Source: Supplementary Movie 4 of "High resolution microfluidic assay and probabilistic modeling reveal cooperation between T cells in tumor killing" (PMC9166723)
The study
The authors form mouse B16 melanoma spheroids in Matrigel droplets held on a microfluidic chip, add cytotoxic T cells by fusing a second droplet, and use time-lapse microscopy and probabilistic modelling to relate T cell behaviour to spheroid fate.

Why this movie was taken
It is part of the description of how T cells behave at and around a spheroid. The spheroid is made of B16-OVA cells, which express ovalbumin; the T cells are mouse OT-1 CD8+ cells, which recognise an ovalbumin peptide, and carry GFP (green). Left panel: green fluorescence with a yellow outline, which appears to mark the spheroid boundary and looks the same in the first and last frames (the paper does not explain it). Right panel: brightfield merged with green. Imaging is widefield (20x objective) in a single plane, so cells moving in 3D can go out of focus. Printed clock 0 to 97 min, 98 frames, so about 1 min apart. Scale bar 20 µm.

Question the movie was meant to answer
How do the T cells move relative to the spheroid over time?

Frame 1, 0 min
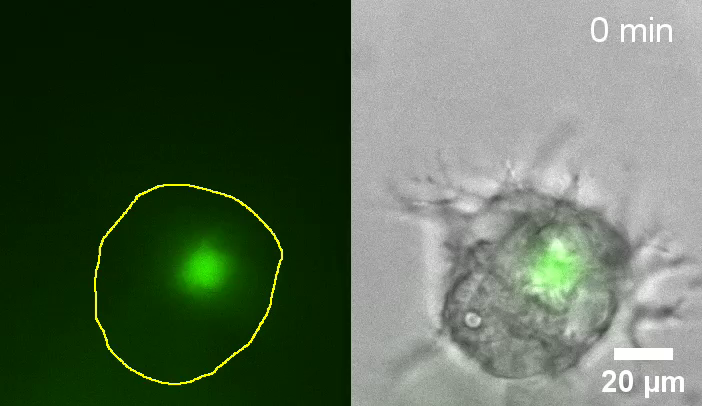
A small B16-OVA melanoma spheroid sits in Matrigel, confronted by OT-1 CD8+ T cells whose receptor recognises the ovalbumin peptide SIINFEKL on the MHC class I molecule H-2Kb. In other work, such T cells crawl through matrix by amoeboid, actin-driven movement at several micrometres per minute. On meeting antigen they slow down, form a synapse and release perforin and granzymes, and activated T cells can also secrete chemokines that draw in others. The experiment asks how the T cells move relative to the tumour: whether they arrive, stay, leave or accumulate, which should bear on whether the spheroid survives.

At the start the spheroid, roughly 65 µm across, looks intact: its cells are packed together with a continuous edge, and thin, branched processes reach from it into the gel, probably melanoma protrusions, though deformed matrix could contribute. One GFP signal lies within the spheroid's outline, off-centre, and none is clear in the surrounding gel. Its diffuse core, about 15 µm wide, is larger than a typical T cell, so it is either one out-of-focus cell or a few close together. A single widefield plane cannot tell whether it has infiltrated the spheroid or sits on its upper or lower surface. Contact is therefore likely, but killing is not evident.

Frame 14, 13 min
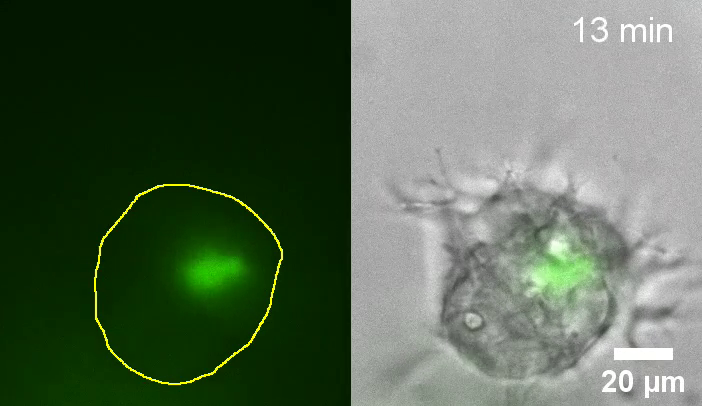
After about twelve minutes of staying put, a T cell polarises abruptly and reaches sideways toward the nearest spheroid margin. Its GFP centre wanders by only about 2 µm until 12 min. The side facing the margin bulges by roughly 2-3 µm at 7-10 min, but draws back by 11-12 min, so this first push does not hold. Between 12 and 13 min the leading end then jumps about 5 µm while the trailing end hardly moves: extension more than displacement of the whole cell.

A push of about 5 µm in a minute fits an actin-driven front that at last finds a passable direction. The earlier pause would fit a T cell held by antigen recognition, but confinement between tumour cells or movement along the optical axis could look the same. If the signal contains several T cells, one may instead be sliding out from beside another; the sharper advancing end could also reflect a cell coming closer to focus.

No T cell leaves or arrives, and the spheroid keeps its packed structure, with no visible sign of killing.

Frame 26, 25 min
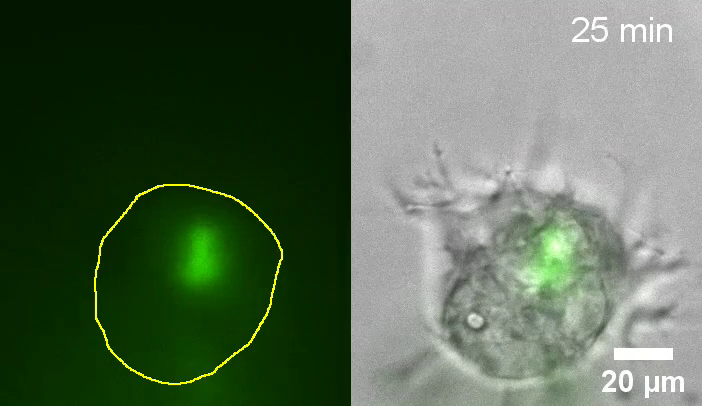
The T cell gives up its reach toward the nearest margin and swings to a new direction. The GFP-positive extension first grows a further 3-4 µm, to within about 8 µm of the margin, and lasts until 16 min, drawing the rear some 3 µm after it. At 17 min it is shrinking as a second arm, 7 µm or more long, points roughly at right angles toward the side bearing the branched processes. Only that arm remains at 18 min and the body has slid back, undoing the step. The signal is compact at 21-22 min, and an extension grows again on that side by 23-25 min.

This fits competing actin-rich fronts, with one collapsing as another wins. A cell held by adhesion or antigen contact, or hemmed in by tumour cells, could search this way with little net travel. Two overlapping T cells remain possible, and the compact phase could be an arm moving out of focus.

A faint GFP haze gathers just beyond the opposite margin from about 22 min and reaches the margin by 25 min, probably a second, out-of-focus T cell coming from the gel. The spheroid still shows no clear damage.

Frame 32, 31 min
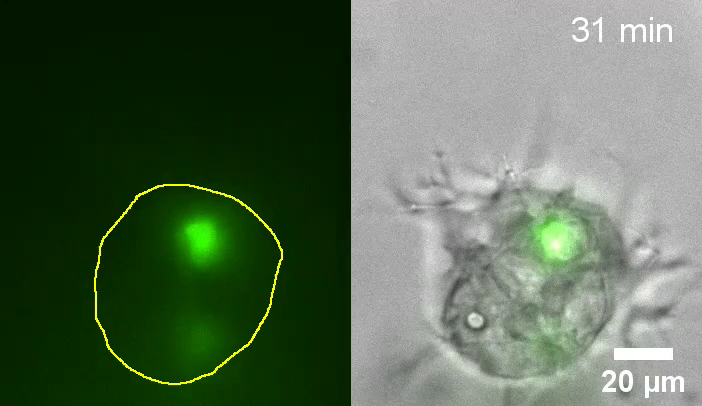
The first T cell now follows its extension: its rear draws in while its front creeps forward, so the body shifts toward the side with branched processes. The GFP-positive trailing end retracts about 8 µm, mostly by 29 min, the front gains only about 3 µm and the centre moves roughly 6 µm, leaving a compact, brighter cell still inside the outline. Actomyosin contraction at the rear probably drives this, turning probing into a short step. Rounding up, or an arm tilting out of focus, could contribute, and the brightening probably reflects concentrated GFP or a cell nearer focus.

Meanwhile a second T cell arrives. The haze that lay across the opposite margin strengthens about twofold, condenses and moves inward, ending roughly 13 µm inside, at 1-2 µm/min. That speed fits crawling in over or through the spheroid from the gel, but one plane cannot distinguish infiltration from passage above or below it. Its heading toward the first cell could be chemokine-guided or chance.

The melanoma cells remain packed, without visible killing.

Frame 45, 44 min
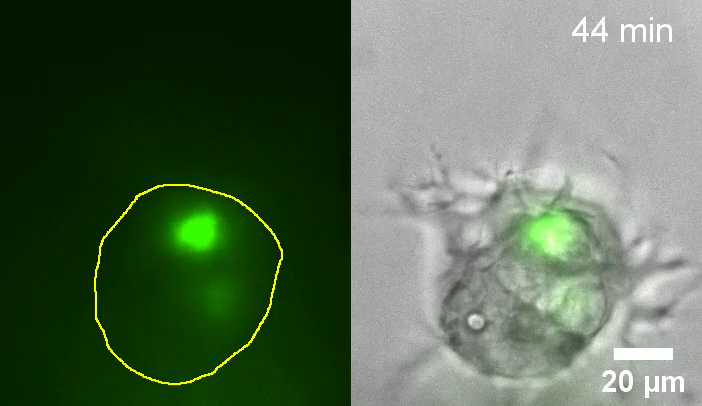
The two T cells behave differently: the second keeps travelling while the first goes on probing around one site. The second cell's faint GFP signal moves about 15 µm farther from the opposite margin in 13 min, quickly at first, barely between 33 and 38 min, then faster again as it veers toward the nearer side. This start-stop crawling could reflect brief antigen contacts or squeezing around tumour cells. The gap between the T cells narrows from about 34 to 24 µm, but the sideways turn gives little support to direct guidance by the first cell.

The first cell extends an arm about 4 µm sideways by 38 min, partly withdraws it by 40 min, and ends only about 3 µm from its start. Such local retention is compatible with antigen engagement or confinement.

Around the second cell, rounded bright contours and darker patches appear among the melanoma cells. They may reflect shape change, cell passage or focus; the spheroid remains cohesive, so killing is not established.

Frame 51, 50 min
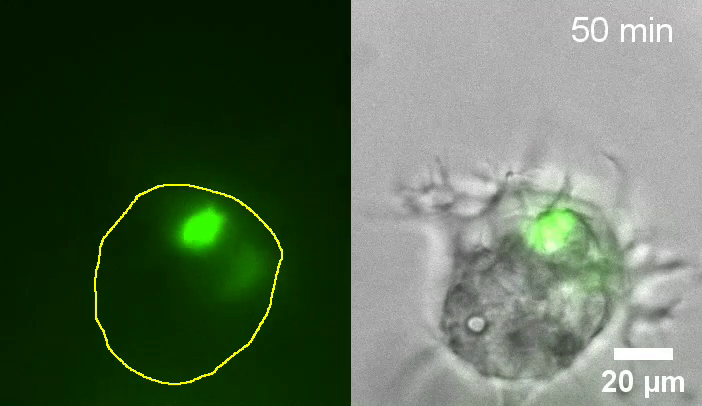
The second T cell makes a quick run toward the nearer spheroid margin, then slows and spreads just inside it. Its faint GFP signal hardly moves until 45 min, covers roughly 12 µm by 47 min, then advances little while stretching toward the edge and becoming broader. A burst near 6 µm/min fits fast amoeboid crawling, and the later elongation suggests a front pushing outward while the body is slowed, perhaps by a tight gap, tumour-cell contact or the matrix boundary. The blur leaves its depth unknown, and it remains within the outline, so it has not left.

The first T cell shifts only about 2 µm and becomes slightly oblique, still retained at its site. The gap between the two narrows only modestly, to about 20 µm, so the run is not clearly aimed at the first cell.

The rounded contours where the second cell had been lose definition and nearby melanoma cells look grainier. Cell passage or focus could explain this as well as early injury; the spheroid stays cohesive.

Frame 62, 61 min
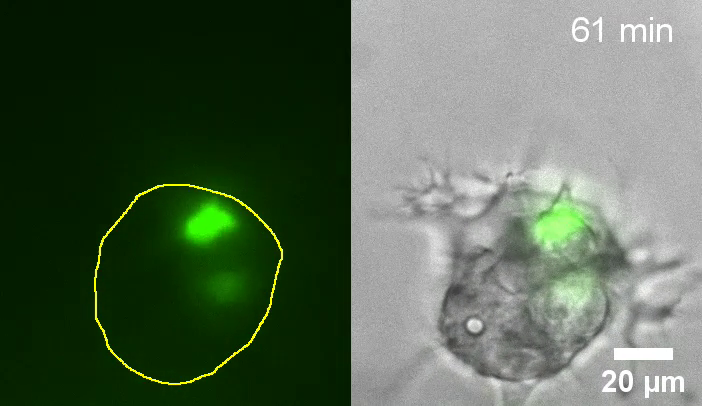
The second T cell abandons the margin and turns back inward, then stays put. Between 50 and 52 min its GFP signal pulls back about 10 µm and becomes compact, so the outward stretch was only a brief probe. A new front probably took over as the old one collapsed. For the next nine minutes it wavers by only a few micrometres, ending with a slight drift back outward. This arrest would fit a stop on antigen recognition, but confinement or movement in depth could look similar.

Over the same period, a rounded, granular body about 25 µm across becomes distinct beneath or around its signal, and a dark wedge persists at the margin it left. A melanoma cell may be rounding up or swelling, possibly from T cell attack, but reshaping or a focus change is also possible, and death is not shown.

The first T cell stays at its site, extending about 4 µm toward the nearby edge by 61 min. Neither T cell leaves, and their spacing hardly changes.

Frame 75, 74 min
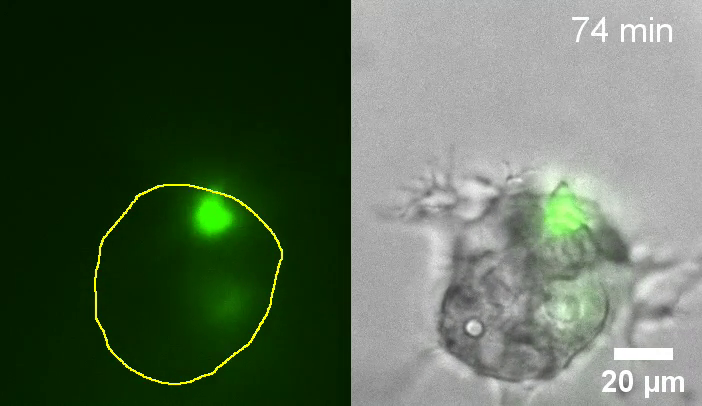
The second T cell breaks its pause and makes a round trip: out to the nearer margin, then back toward the rounded melanoma body. Its faint GFP signal moves about 10 µm outward by 65 min and lingers against the edge until about 71 min. It then reverses at about 4 µm/min, ending deeper along the spheroid than it began. A new actin front on the inner side probably takes over. Adhesion to tumour cells, antigen or resistance from the matrix could explain why it turns back twice, but chance reorientation could too. The earlier arrest was therefore temporary, and the T cells' gap widens from about 22 to 31 µm, arguing against steady mutual attraction.

The first T cell briefly extends a short side arm at 68 min, then gathers into a compact wedge by 74 min, about 3 µm nearer its margin and with its apex now touching it. It lies beneath a tent-shaped part of the margin drawn out to a point, so it may sit in a pocket there, poised to push outward.

A ring roughly 10 µm wide sharpens inside the rounded body while the second T cell is away, so it belongs to the tumour side: perhaps a nucleus or vacuole coming into focus. Injury is possible, but the spheroid remains cohesive.

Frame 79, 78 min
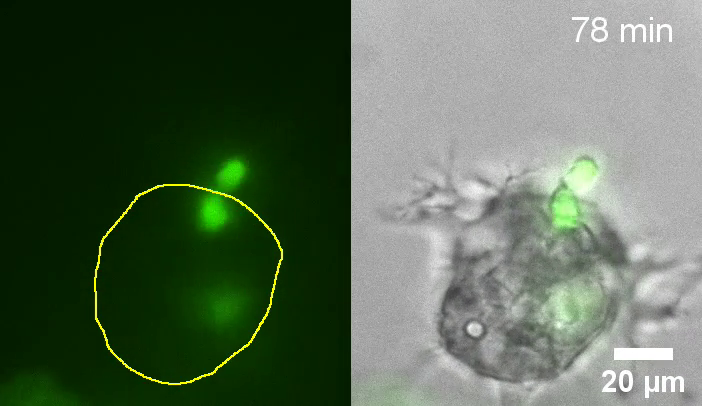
The first T cell begins leaving the spheroid, apparently by squeezing through a narrow gap. A thin GFP-positive process crosses the nearest margin by 76 min, beside the tip of the tented projection, and advances about 3-4 µm/min while the body inside barely moves. Between 77 and 78 min the outer part swells into a lobe about 10 µm long and the inner part shrinks, joined by a narrow waist at the margin. This suggests an actin-driven front opened the way and rear actomyosin contraction then pushed cytoplasm, perhaps the nucleus, through. In other work, T cells crossing endothelium can send protrusions through without myosin IIA but need it to squeeze the nucleus after them (PMC3777879). The waist favours confinement as part of the earlier retention, and a weakening antigen contact could have helped release it. One cell emerging from a pair remains possible, though the inner loss argues for a single cell.

The second T cell shifts briefly inward and returns. A broad GFP haze appears in the gel beyond the opposite margin from 76 min, probably another T cell, far out of focus. The ring in the rounded melanoma body blurs and its centre lightens, perhaps through focus; the spheroid remains cohesive.

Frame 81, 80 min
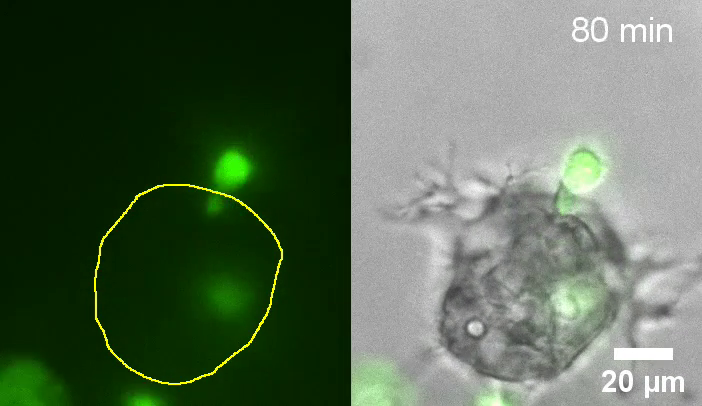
The first T cell pushes most of its body out of the spheroid in about two minutes. Its outer lobe swells to a rounded body about 12 µm wide while the inner part shrinks from roughly 10 µm to a 5 µm tail, yet the front advances only about 3 µm. The share of its GFP lying outside rises from under half to about nine-tenths, a reciprocal change that strongly favours one cell over a pair. The cell is emptying itself through the constriction at the margin, probably by rear actomyosin contraction, and the bulk of it, likely including the nucleus, is now outside. As it leaves, the tented margin above its pocket collapses to a thin stalk. The lingering tail could be a uropod still adhering to melanoma cells or caught in the gap.

The second T cell drifts about 4 µm back toward the first cell's side, too little to imply following. Beside it, the centre of the rounded melanoma body becomes a refractile patch about 10 µm wide; swelling or a vacuole is possible, but so is focus.

Beyond the opposite margin, a third T cell's signal appears within about 5 µm of the spheroid, while the broad haze brightens roughly 20 µm away. Chemokine attraction is possible, but so is chance. The spheroid stays cohesive, with no obvious hole at the exit site.

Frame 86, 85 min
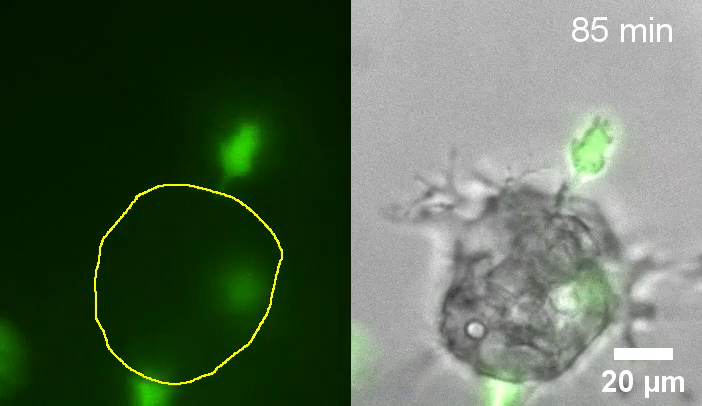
The first T cell pulls away into the gel but stays tethered to the spheroid by its rear. Its GFP-positive tail thins at the margin and at 85 min is a fine thread that still reaches it. Meanwhile the front sends a short arm to one side at 82 min, withdraws it by 83, tries the other side at 84, and finally elongates to nearly 20 µm, pointing outward. Its centre moves about 7 µm, half of it in the last minute. Competing actin-rich fronts probably searched for a passable route while the adhering or trapped uropod held the cell back. In other work, T cells with myosin II blocked trail very long uropods, so rear contraction normally helps such a tail let go (PMC3777879).

The second T cell drifts about 6 µm toward the nearer margin, still inside, beside the persisting refractile patch. At the opposite margin, a third T cell's signal touches the outline by 82-84 min and reaches a few micrometres across it at 85 min, making contact likely but not entry. The broad haze, probably a fourth T cell, slides along the spheroid's flank and largely out of view. The spheroid remains cohesive after the exit.

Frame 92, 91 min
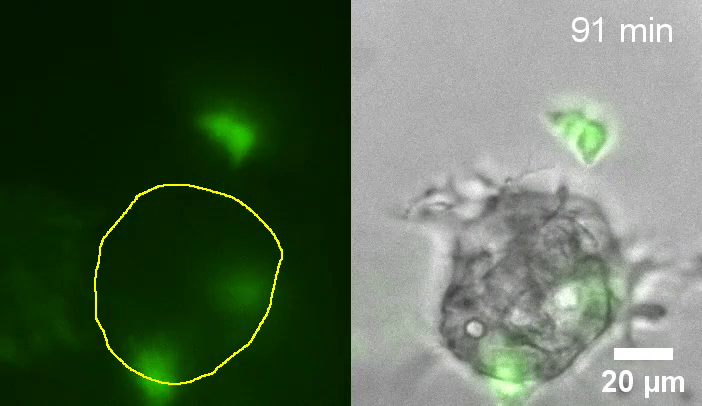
The first T cell breaks its last tether to the spheroid and turns to travel alongside it. Its thin GFP-positive tail reaches the margin until about 88 min, then shortens into the body, leaving a gap of roughly 10 µm by 91 min. Meanwhile its front tries one side at 86 min and straight outward at 87-88, then commits toward the side with branched processes. Probably the adhering uropod had held the cell back until it detached or rear contraction pulled it free, as a new actin front turned the cell. A thin unlabelled stalk stays behind on the margin, so that part is tumour or matrix, not T cell.

As this cell departs, the third T cell crosses the opposite outline. It hovers with only its front inside until 88-89 min, then reaches about 10 µm inward by 91 min, with more than half its GFP inside. The inner part is blurred, so it may be entering or crawling over or under the tumour cells.

The second T cell stays put and dims only slightly, probably through focus. The fourth cell's haze returns along the flank broader and dimmer, more than 30 µm across, and its edge comes within about 10 µm of the outline: probably a T cell moving farther from the focal plane while drawing near in projection. The spheroid remains cohesive.

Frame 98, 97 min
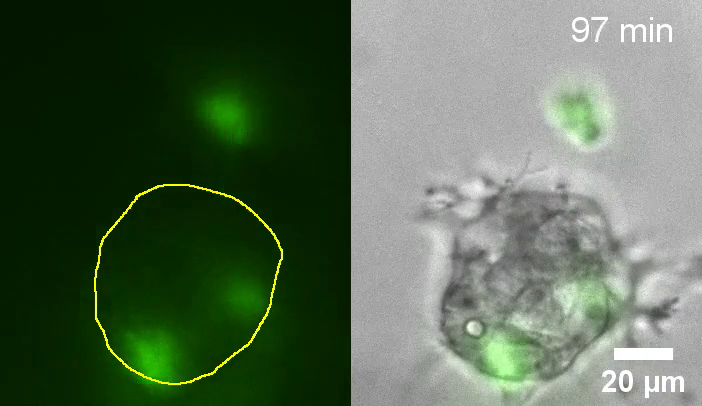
The first T cell abandons its turn, pauses, then takes another step away from the spheroid. It draws its extended arm into the body by 93 min and is nearly round at 94-95 min. A new extension appears at 96 min, pointing obliquely outward, and the rear follows by 97 min, widening the gap to the margin from about 10 to 17 µm. An actin front probably collapsed and another took over, so the stop-and-probe pattern persists in the gel and needs no antigen contact at that moment.

The third T cell draws its outer part across the opposite margin, and nearly nine-tenths of its GFP signal now lies within the outline. This supports infiltration, though crawling over or under the surface remains possible. The fourth cell's very broad, dim blur slides across the margin from about 92 min and overlaps much of the spheroid by 97 min. It is so defocused that this cell must be well above or below the plane, so contact cannot be judged. The second T cell shifts only 2-3 µm.

One cell has therefore left while one arrived, one stayed and another passes close by: exchange rather than steady accumulation. The spheroid remains cohesive after 97 min; late changes in melanoma texture coincide with a probable focus shift, so killing is not shown.

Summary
OT-1 T cells probably find melanoma cells by crawling: actin-rich fronts extend and compete, and actomyosin contraction pulls the rear along. Antigen contact or tight spaces can interrupt this. The first T cell began within the spheroid's outline and mostly probed around one site, but its short steps carried it roughly 15 µm toward its eventual exit margin by 61 min. It put a process through that margin at about 76 min, moved most of its body outside by 80 min and freed its tail near 88 min. It then kept stopping and probing in the gel. A second T cell came in across the opposite margin at about 24-31 min, crossed the spheroid in bursts, paused at 52-61 min, visited the margin and turned back, and was still within the outline at 97 min. A third touched the opposite margin by about 84 min and lay mostly within the outline by 97 min. A fourth, far out of focus, moved along the flank from 76 min and overlapped the spheroid in projection at the end. The melanoma cells changed shape and texture but stayed cohesive, so killing is not shown. That is not surprising: in other work more than 90% of single OT-1 contacts with B16F10/OVA cells left the target alive (PMC8410835), and spheroid break-up in this study's companion movies takes hours.

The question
The T cells do not simply arrive and stay: they probe locally, cross the spheroid, leave it and reach it during the same 97 minutes. The movie answers this partly. Exit is clear: the first cell is inside the outline at 61 min, straddles the margin at 80 min and is about 17 µm away at 97 min. Movement along the spheroid is visible for the second cell from 31 to 97 min. Arrival is supported for the second cell at 24-31 min and for the third from 80 to 97 min. A single widefield plane leaves true infiltration uncertain, and four cells around one spheroid cannot establish rates, attraction or any link to spheroid fate.

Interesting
First, the T cell leaves through a narrow waist, its front lobe swelling as the inner part empties while the tail lingers. The margin had been drawn into a tent over it and collapses to a thin stalk as it goes, which suggests it sat in a pocket. Rear contraction probably pushes it through, as myosin IIA does for T cells squeezing their nucleus across endothelium (PMC3777879). I am confident of the shape change, less so of the mechanism. Confocal imaging with nuclear and myosin reporters, plus acute myosin II inhibition, would test it.

Second, stop-and-probe movement continues in the gel, so tumour contact is not required at that moment, although earlier stimulation could persist. Confidence is moderate, from one cell. Calcium reporters and spheroids lacking ovalbumin would separate antigen-driven stops from intrinsic or matrix-driven ones.

Third, a rounded melanoma body about 25 µm across becomes distinct near the second T cell by 61 min. A ring sharpens inside it by 74 min, and from about 80 min a refractile patch roughly 10 µm wide takes its place and is still visible at 97 min. It could be sublethal injury, a vacuole, normal reshaping or a focus change; confidence in injury is low. Caspase and membrane-permeability reporters in 3D, with and without perforin, would decide.

